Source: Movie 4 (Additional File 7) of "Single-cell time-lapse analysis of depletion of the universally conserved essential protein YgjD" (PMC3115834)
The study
The authors put essential Escherichia coli genes under the arabinose-inducible promoter Para, so that moving cells from L-arabinose to glucose stops transcription and the existing protein is gradually diluted and degraded. They film single cells growing into microcolonies and track size, elongation and division. The main gene is ygjD; three other essential genes (dnaT, fldA, ffh) were depleted for comparison.

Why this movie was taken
It is one of the comparison depletions. The strain is an MG1655 derivative with Para-fldA (kan-araC-Para-fldA); fldA is described as essential for isoprenoid biosynthesis. Cells were shifted from 0.1% arabinose to an LB agar pad with 0.4% glucose under a cover slip, at 37°C. Single panel, greyscale transmitted light (it looks like phase contrast, cells dark; the paper does not name the mode), no fluorescent marker. One frame every 4 min, 80 frames, about 5.3 h in all; no printed clock. Scale bar 5 µm.

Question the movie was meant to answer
How do growth, division and the appearance of the cells change, if at all, as FldA is depleted, and is this like or unlike depletion of other essential proteins?

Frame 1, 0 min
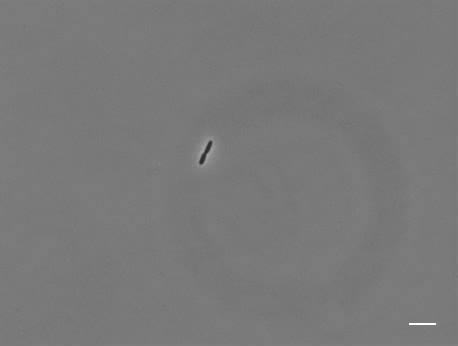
A single *E. coli* founder is about to grow into a microcolony while living on a finite stock of FldA. FldA is flavodoxin I, a small FMN-carrying electron shuttle. Other work shows that it supplies electrons to IspG and IspH, the iron-sulfur enzymes at the end of the MEP pathway, which makes all of the cell's isoprenoid precursors. From these come undecaprenyl phosphate, the lipid that carries peptidoglycan subunits across the inner membrane, and the respiratory quinones. On glucose without arabinose, AraC no longer activates Para and catabolite repression tightens the shut-off, so each division should dilute the remaining FldA. The experiment asks whether the cells then slow, stop dividing, change shape or lyse. Wall failure is a plausible outcome, but only a prediction.

For now the cell looks healthy and is late in its division cycle. It is a straight rod about 4.5–5 µm long and 1 µm wide, pinched near the middle, where the FtsZ-organised divisome is presumably building the septum. Both halves are similar in length and evenly dark, which indicates dense, intact cytoplasm with no bulging or leakage. FldA made before the shift probably still meets demand, though one frame cannot show growth rate or protein level.

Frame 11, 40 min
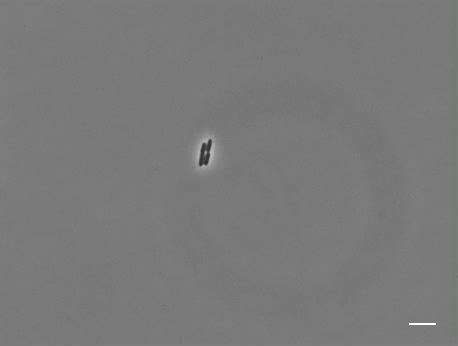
The founder completes division, and both daughters keep growing, so the FldA they inherited still supports wall synthesis and septation. The septum deepens while the cell lengthens to about 5 µm. Between 8 and 12 min the halves fold at the division site and begin lying side by side. That quick shift is probably mechanical: elongating daughters push against each other while friction and adhesion to the pad resist, and the weakened septal link gives way.

Each sister then elongates at a nearly constant width, from roughly 2.5–3 µm to 4–5 µm. The slightly longer one is now deeply pinched at mid-length, about 28 min after separation, while its sister is less advanced, an ordinary size difference. Total cell length has roughly doubled in 40 min, so without new synthesis FldA should have been diluted about twofold. This is slower than typical LB growth, but adaptation to the pad could explain that as well as early depletion. Neither cell bulges or pales.

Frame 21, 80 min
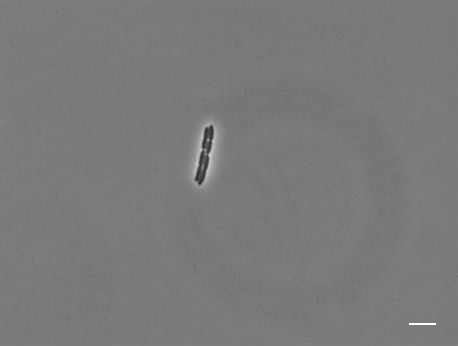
The four cells formed by the second division elongate and constrict again, so falling FldA has not stopped growth or septation. The septa of both founder daughters close at about the same place by roughly 48–60 min, leaving two side-by-side pairs end to end. This time the new sisters do not fold. Each cell's lateral neighbour probably braces it, so growth pushes the pairs apart along the rod axis.

The colony lengthens from about 5.1 to 11.3 µm at nearly constant width. Summed cell length more than doubles in 40 min, giving a doubling time near 33–35 min. Growth is a little faster than before, so adaptation to the pad probably explains part of the slower start. It still lags the parent MG1655, which doubles in roughly 20–25 min on the same glucose medium; a mild FldA shortage from the outset, or another strain or preculture difference, therefore remains possible. By 80 min the cells are about 5–6 µm long, and the pair nearer one end is clearly pinched at mid-length, ahead of the other, slightly longer pair.

Without new synthesis, growth should have diluted FldA about four- to fivefold. The cells remain dark and rod-shaped, so the envelope appears intact.

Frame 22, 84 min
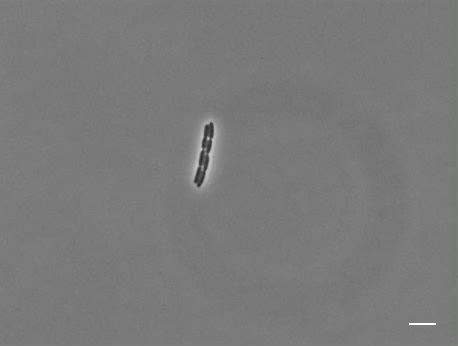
The lagging pair of cells catches up, so all four cells are now at or near their third division and the divisome is still working on the remaining FldA. At 80 min this pair showed only a faint waist. By 84 min both cells are sharply notched at mid-length, with a bright gap between them where the narrowing walls leave space. In the leading pair the notches have deepened into near-complete breaks, leaving four tiers of two short rods. Phase contrast cannot show whether cytoplasm is already sealed off at each septum. The lag between pairs is only a few minutes, ordinary for cells descended from slightly unequal divisions.

Elongation continues during constriction: the colony lengthens about 8%, to roughly 12 µm, matching the earlier 35 min doubling time. FldA diluted roughly fivefold therefore still seems to cover lipid-carrier demand, including septal wall synthesis. The cells show no bulging, paling or filamentation.

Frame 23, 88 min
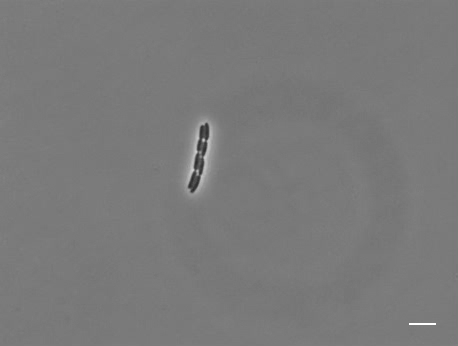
The four cells finish, or nearly finish, their third division, so the microcolony now reads as eight short rods, two abreast in four tiers, still dividing on inherited FldA. The constrictions seen at 84 min have become clear breaks in both pairs, with bright gaps where newly formed poles round off. The lagging pair has all but caught up. Pole rounding needs septal peptidoglycan to be both made and split by amidases, so lipid-carrier supply to the septum probably remains adequate, although phase contrast still cannot confirm cytoplasmic separation.

Growth does not pause for septation: the colony lengthens about 8% again, to roughly 13 µm, keeping the 35 min doubling time. New sisters stay end to end, with only a slight tilt at the tier junctions. This fits lateral neighbours bracing them, as at the second division. Growth should have diluted FldA between five- and sixfold, yet the rods remain dark, even in width and free of bulges, so no depletion phenotype is visible.

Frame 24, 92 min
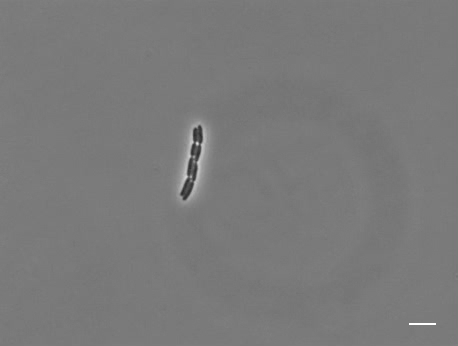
The eight cells have moved on from separating to elongating, still running on FldA inherited from before the shift. No new constrictions appear within the rods, as expected early in a cell cycle. The gaps between tiers stay open and bright, which supports the earlier reading that the third division is complete or nearly so. Cells are now roughly 2.3–3.8 µm long. Those in the two tiers from the later-dividing pair are on average longer, probably because that pair kept elongating for a few minutes more before its septa closed. Each tier holds one descendant of each founder daughter, so this is a difference between the pairs rather than between the two founder lineages.

The colony grows by about 7%, to nearly 14 µm, so elongation continues close to the earlier pace. Growth should have diluted FldA about sixfold, yet the rods stay dark and uniform in width. Either FldA was made in excess before the shift, or existing isoprenoid products, such as recycled undecaprenyl phosphate, are buffering its loss; these frames cannot separate the two. The tiers remain paired and gently bowed, with no further folding.

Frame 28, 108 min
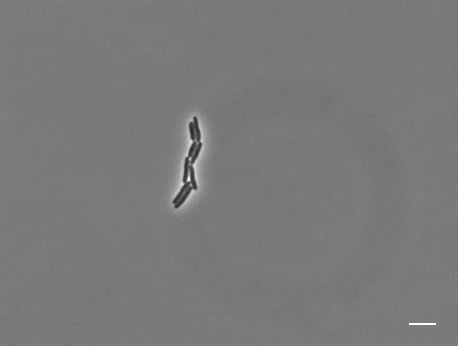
The eight cells continue elongating within one cell cycle, and their growth now buckles the microcolony. Most rods lengthen from about 3-4 µm to 3.5-5 µm, with no clear new constrictions. Summed cell length rises by roughly a third in 16 min, close to the earlier 35 min doubling pace.

The tiers pivot at their pole-to-pole junctions, so the straight column becomes a zigzag. In the tier next to one end, one rod slips past the neighbouring tier from about 100 min, then splays away from its lateral partner, opening a gap by 108 min. Elongation has probably built up axial compression against pad friction, released where contacts between poles are weakest. Lateral bracing, invoked earlier, therefore only delays folding.

Without new synthesis, FldA should be diluted seven- to eightfold. Yet the rods stay dark and without bulges, and this rearrangement looks like ordinary colony mechanics rather than a depletion defect.

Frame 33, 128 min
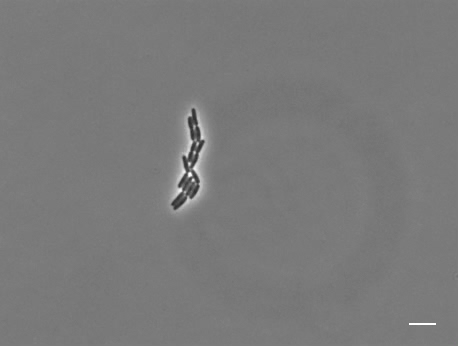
The eight cells go through their fourth division on falling FldA, bringing the microcolony to about sixteen cells, but their elongation is beginning to lag. Septation starts in the end tier beside the splayed pair, where clear mid-length gaps appear by about 116-120 min. The splayed pair and the opposite end tier follow, and the last tier becomes visibly notched by 124-128 min. This comes roughly 30-45 min after the third division, so septation stays close to schedule; the stagger is ordinary loss of synchrony. Summed rod length, however, gains only about 20% from 108 to 120 min, a doubling time near 45 min, and dark cell area then gains only about 3% by 128 min, although opening septal gaps subtract from it. Falling FldA could already be limiting, though this first lag alone does not identify the cause.

The splayed rods fold at their new division sites. One kinks by 120 min, and the other's outer daughter swings inward between 120 and 128 min, to lie beside the neighbouring tier. Growth pressure probably bends the weakened septal links, and close contact then aligns the rods, so the column becomes a small side-by-side bundle there.

Growth should have diluted FldA about tenfold, yet the daughters are short, dark and even in width, with no filamentation, bulging or lysis. Septal wall synthesis therefore still appears adequately supplied.

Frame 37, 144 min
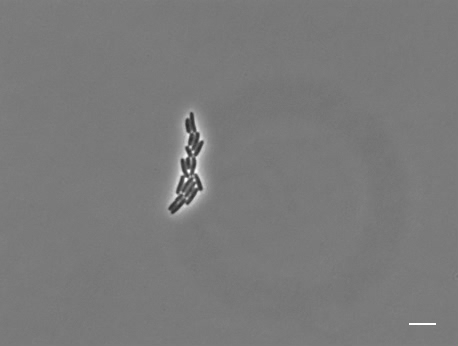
The sixteen cells are early in their next cycle, and their elongation continues to slow. Summed rod length rises by only about 10% from 132 to 144 min, a doubling time near 90 min, against about 45 min from 108 to 120 min; no new constrictions are clear. These short, crowded rods are hard to measure, so the rate is approximate, but the trend runs across two intervals. Falling FldA, now diluted perhaps 11- to 12-fold, could be limiting isoprenoid supply. Exhaustion of the pad is a weaker explanation, because parent MG1655 on the same glucose medium keeps multiplying past this age and colony size.

The colony stays about 19 µm from end to end, so what growth remains goes into overlap and fanning. Between 136 and 144 min, the second tier from the thin end slips alongside the splayed rod of the next tier. Farther along, a tilted rod swings closer to a neighbouring pair, making three abreast. Both shifts suggest that pole contacts yield under compression. The rods remain dark and free of bulges, so no wall failure is visible.

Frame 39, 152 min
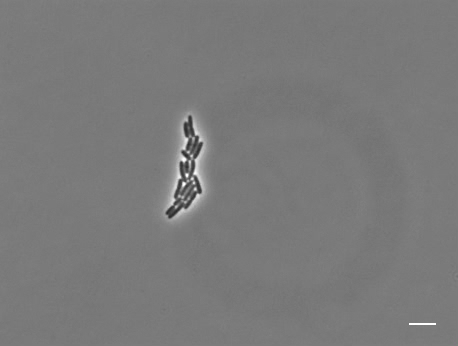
The cells are still elongating, but only slowly, which extends the slowdown seen at 144 min. Summed rod length rises by only a few percent in 8 min, where a 35 min doubling predicts about 17%. Individual lengths in the crowded group remain uncertain. FldA, diluted about 12-fold if none is made or degraded, may be limiting the isoprenoid pathway, but local nutrient or oxygen conditions on the pad remain an alternative.

Division has not stopped. One rod of the end pair at the tilted end shows a gap along its length by 148 min, and the gap is clearer at 152 min, marking the start of the fifth division. It was about 4.5 µm long, at the short end of the 4–6 µm range of cells dividing in the previous round. That fits slower-growing cells dividing smaller, though one cell is weak evidence.

Near the middle of the colony, a short rod pivots outward, probably levered by elongating neighbours. All rods remain dark and bulge-free, so the envelope still appears intact.

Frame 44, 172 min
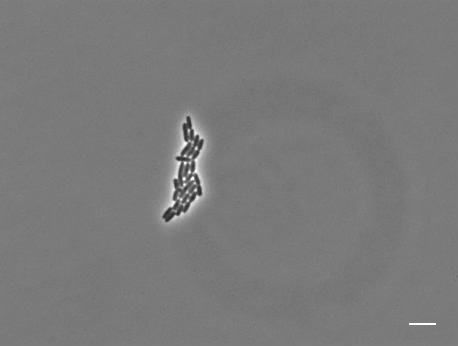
The cells enter a patchy fifth division while adding little length, so septation is now outpacing elongation. The flanking rod beside the crowded group breaks at mid-length by about 164 min, and rods at the tilted end also separate. Others, including several middle-tier rods, show no clear break. This comes roughly 40 min after the fourth division, so the cycle has stretched only slightly, but many new daughters are just 2–2.5 µm long.

Undivided rods that can be followed lengthen by perhaps 10–20% in 20 min, where a 35 min doubling predicts nearly 50%. This strengthens the case for slowing and small-cell division. In other work, *E. coli* shifted to slower growth also divides smaller. Limited isoprenoid supply, perhaps lowering quinones or lipid carrier, could be responsible; so could pad conditions, though a colony this small probably has not exhausted LB.

Neighbours lever the outward-pivoting rod nearly crosswise by 164 min, where it stays. No cell filaments, bulges clearly or lyses.

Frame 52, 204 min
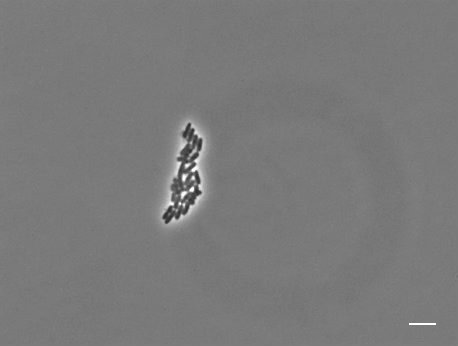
The cells begin to lose their shape and lyse, the first clear depletion phenotype. At the thin end, one undivided rod turns pale by 176 min and is only a remnant by 180 min, so its envelope has ruptured and dense cytoplasm has escaped within minutes. Its neighbours swing into the space. In the mid-colony group, one rod also seems to be lost by 180 min while another tilts across the gap.

Other cells deform without vanishing. From 188 min, cells on one flank become wider, greyer and rounded, and the crosswise rod turns lumpy. By 200 min a rod on the opposite flank has shortened into a dark, lobed body, and holes open in the crowded group. Swelling with contents retained suggests that the wall yields before the membrane breaks in these cells.

The colony shortens from about 20 to 19 µm between 172 and 180 min, when the end rod is lost and its neighbours topple inward, then keeps that length. Scarce undecaprenyl phosphate probably limits wall synthesis while hydrolases keep cutting, until turgor deforms or breaks the wall. In other work, E. coli depleted of the undecaprenyl pyrophosphate synthase UppS also become misshapen and lyse after several generations (PMC12826051). Small differences in remaining FldA or lipid carrier could explain the staggered failures. Lysis makes simple nutrient exhaustion a weaker explanation for the earlier slowing.

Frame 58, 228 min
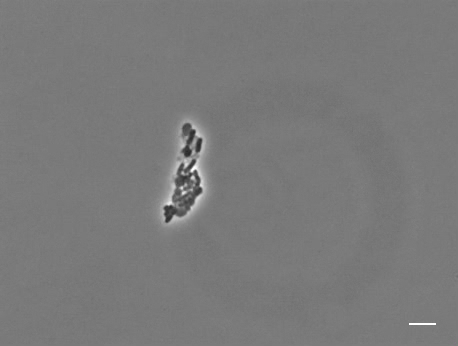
Lysis spreads through the microcolony, and more cells lose their rod shape before or instead of vanishing. In the narrow neck between the end group and the crowded middle, one rod fades to a ghost by 208 min and its neighbour is gone by 212 min, leaving pale debris beside a compact, dark body. A rounded, greyer body appears near the opposite tip at 212 min and persists, and the rods at that tip become lobed by 212-216 min. At the first tip, cells that were rods at 220 min become a round body about 2 µm wide by 224 min, and a nearby rod pales.

Rounding suggests that the peptidoglycan no longer constrains turgor while the membrane still holds some contents, much like a spheroplast; the greyness fits diluted or partly leaked cytoplasm. This supports failed lipid-carrier supply, though it does not prove it.

Surviving rods barely elongate, and the colony stays near 19 µm. Cells beside the ruptures tilt and regroup, probably because collapsing neighbours no longer support them.

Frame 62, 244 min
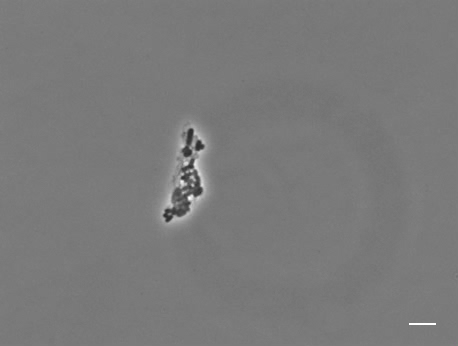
Envelope failure continues in steps, with cells passing through swollen intermediates before lysing. The round body at the first tip collapses to a faint ghost by 232 min, 4–8 min after it appeared. Its abrupt loss supports the spheroplast-like reading: a membrane held most of the contents, then ruptured. The rounded grey body near the opposite tip still persists, so survival after rounding varies.

In the group at the first tip, a rod that was smooth at 232 min is shorter and has a dark side lobe by 236 min, then stays that way. The wall has probably failed locally, letting membrane and cytoplasm bulge out while the cell remains sealed. At the opposite tip, cells drop out from 232 min and gaps open.

The largest loss comes between 240 and 244 min, when a swollen grey cell and an adjacent rod on one flank become pale debris and a hole opens on the other flank. Neighbours may have lost support together, or the timing may be chance. The remaining tip rod does not measurably elongate.

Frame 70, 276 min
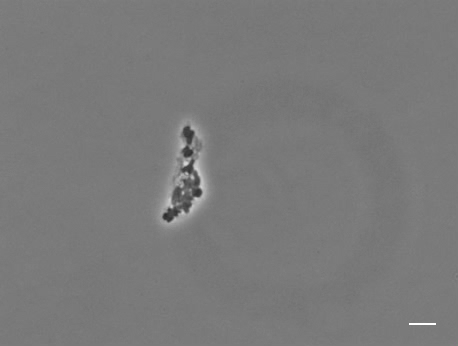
The last intact rod at the first tip now loses its shape, so hardly any clear rods remain in the microcolony. It is still straight and smooth at 256 min, but by 260 min its outer end is broad and lobed above a tapered base, and it stays dark through 276 min. The wall has probably given way near that pole while the membrane still holds dense cytoplasm. Its side-lobed neighbour, still dark at 252 min, is a pale ghost by 256 min, so that bulge lasted at least 16 min before rupture. In other work, E. coli bulging under a β-lactam lyse within about 3 min unless osmotically protected (PMC8372035), so this cell probably had low turgor or some wall left around the bulge.

Near the opposite tip, the rounded grey body is lost by 252 min and neighbouring cells remain as smaller lumps around a gap. The crowded middle then loses more cells, leaving pale debris, while a dark, rounded cell persists on its flank.

Changes are smaller after about 264 min, perhaps because few turgid cells remain to burst. No cell visibly elongates or divides. Dark remnants may retain cytoplasm, but phase contrast cannot show whether they are alive.

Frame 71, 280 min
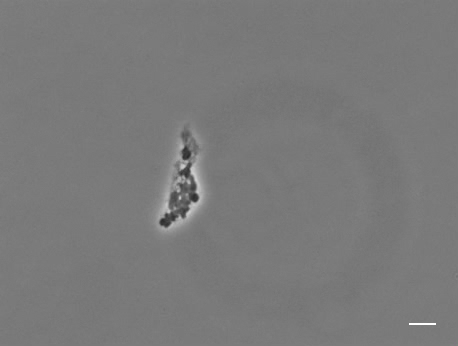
The lobed cell at the first tip now ruptures, so the wall failure that began about 20 min ago ends in lysis. It was dense and dark at 276 min, but by 280 min it is a pale ghost with diffuse material trailing past its end. Loss within one 4 min interval fits sudden membrane rupture better than slow leakage. The long delay suggests that the membrane, perhaps with remaining wall or reduced turgor, held the contents well after the shape failed. It also weakens the earlier suggestion that few turgid cells remained, since at least one dark remnant was still sealed.

In the same interval most of the microcolony slides about 1 µm toward the opposite tip, while the compact dark body next to the ghost moves only about 0.3 µm and so is left behind. The ghosts and debris around it probably stick to the pad and stretch. Because the slide and the rupture fall in the same 4 min, mechanical disturbance may have helped to break a weakened cell. The crowded middle, the rounded cell on its flank and the lumpy dark cells at the opposite tip show no clear further loss, and no cell visibly grows or divides.

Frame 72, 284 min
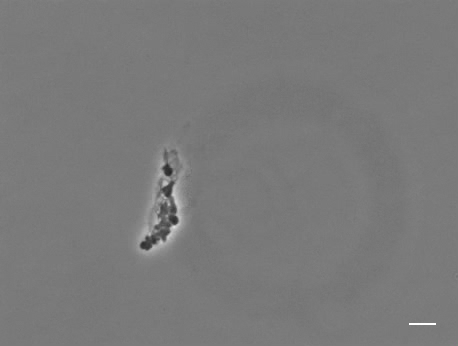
Lysis continues within the microcolony. On the flank opposite the rounded cell, the grey cells present at 280 min are gone by 284 min, leaving a bright gap bordered by a thin, curved outline, probably collapsed envelope. The ghosts at the first tip now look like empty, folded outlines, suggesting that most contents have dispersed, although a focus change could also sharpen them.

The remains shift together by about 5 µm toward the opposite tip, largely keeping their arrangement. This is too fast and coordinated for growth, so stage drift or passive sliding is likelier. A faint smudge where the first tip lay could be debris left behind, but image persistence is possible.

Within that shift, the compact dark body ends up about 1 µm farther from the opposite tip, probably because the lysed material between them yields and stretches. It, the wedge-shaped body at the neck, the rounded flank cell and the opposite-tip lumps stay dark, so some remnants still hold dense material.

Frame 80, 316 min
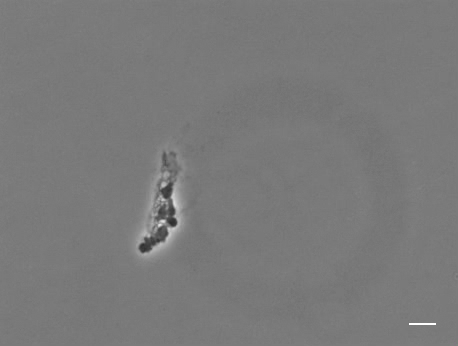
The microcolony ends with its last dense remnants still failing one at a time, and no cell resumes growth. The compact dark body at the first tip is gone by 288 min, leaving pale, vesicle-like debris. That loss within one 4 min interval again fits sudden rupture of a sealed, pressurised cell.

Between 296 and 300 min, the lumpy cells beside the rounded flank cell reorganise: a bright gap opens next to it, and the remaining material becomes a smoother, greyer oval. One cell has probably lysed while its neighbour swelled or rounded into the space, though crowding hides which did what. Little then changes through 316 min. The wedge-shaped body, rounded flank cell and opposite-tip cluster stay dark, but their viability is unknown.

The smudge beyond the first tip persists, favouring left-behind debris over image persistence. Overall, FldA depletion allows several divisions, then slowing, shape loss and staggered lysis, consistent with failing isoprenoid-dependent wall synthesis, though lipid carrier was not measured.

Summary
FldA shuttles electrons to IspG and IspH, which make isoprenoid precursors and so supply quinones and the lipid carrier for peptidoglycan. With transcription off in glucose, these *E. coli* cells lived on inherited FldA. The founder finished dividing by about 12 min and its descendants divided again near 48–60 and 84–88 min, remaining dark, even rods. At best they doubled in about 33–35 min, slower than parent MG1655 on the same medium (roughly 20–25 min). The fourth division (116–128 min) was close to schedule, although growth should have diluted FldA about tenfold.

Elongation slowed from about 108–130 min: doubling time was near 45 min by 120 min and near 90 min by 144 min. A patchy fifth division, from 148 to 172 min, produced many cells only 2–2.5 µm long. Lysis began at 176–180 min and spread cell by cell. From about 188 min some cells swelled, rounded or grew lobes before or instead of rupturing. By 316 min only ghosts and a few dark, misshapen bodies remained. Failing wall synthesis against turgor fits this sequence best, though neither FldA nor lipid carrier was measured.

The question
The movie answers the first part clearly, for one microcolony: divisions proceed regularly through 128 min, but elongation already lags by then and slows strongly while division continues, producing small cells (see 128, 144 and 172 min). Rods later swell, pale and lyse (204, 244 and 316 min). No filaments form, so depletion does not block division first. Crowded rods make the rates approximate.

The companion movies show that the outcome depends on the protein. Cells depleted of YgjD also slow and become very short, but stay dark and intact to the end of their roughly 5 h movie. Cells depleted of DnaT grow into long filaments, many of which later turn to ghosts. Cells depleted of Ffh gather dense inclusions and become distorted. FldA depletion therefore resembles YgjD depletion in its small-cell phase, but not in its end by shape loss and lysis. MG1655 on glucose keeps growing to hundreds of cells, so glucose alone does not cause this. There is no movie of the Para-fldA strain kept on arabinose, so its slower early growth cannot be assigned to depletion.

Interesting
1. *Slowing and small-cell division precede lysis.* Falling quinones, a ppGpp response or scarce lipid carrier could slow growth before the wall fails. Another flavodoxin-dependent reaction is less likely, because the isoprenoid pathway is reported to be the only one in *E. coli* that strictly needs FldA, and a mevalonate bypass replaces it (PMC12605070). Moderate confidence. Test by filming depletion in a bypass strain, which should abolish both slowing and lysis, and by tracking quinones and a ppGpp reporter.

2. *Cells fail by different routes.* Some rods vanish within 4–8 min. Side-lobed cells lasted about 16–20 min (236–252 and 260–280 min), a rounded body near the opposite tip lasted from 212 to 248 min, and a flank cell that became lobed by 200 min was still dark at 316 min. Bulges under a β-lactam last about 3 min (PMC8372035), so residual wall or low turgor may protect these cells. The variety is clear; the cause is a guess. Test with fluorescent D-amino acids, a membrane-integrity dye and osmotic shifts at fast frame rates.

3. *The phenotype is delayed.* Excess FldA or recycled undecaprenyl phosphate may buffer several generations; UppS-depleted *E. coli* also lyse only after several generations (PMC12826051). Moderate confidence, since dilution is inferred. Test by quantifying tagged FldA and lipid carrier over time, and by varying arabinose before the shift.

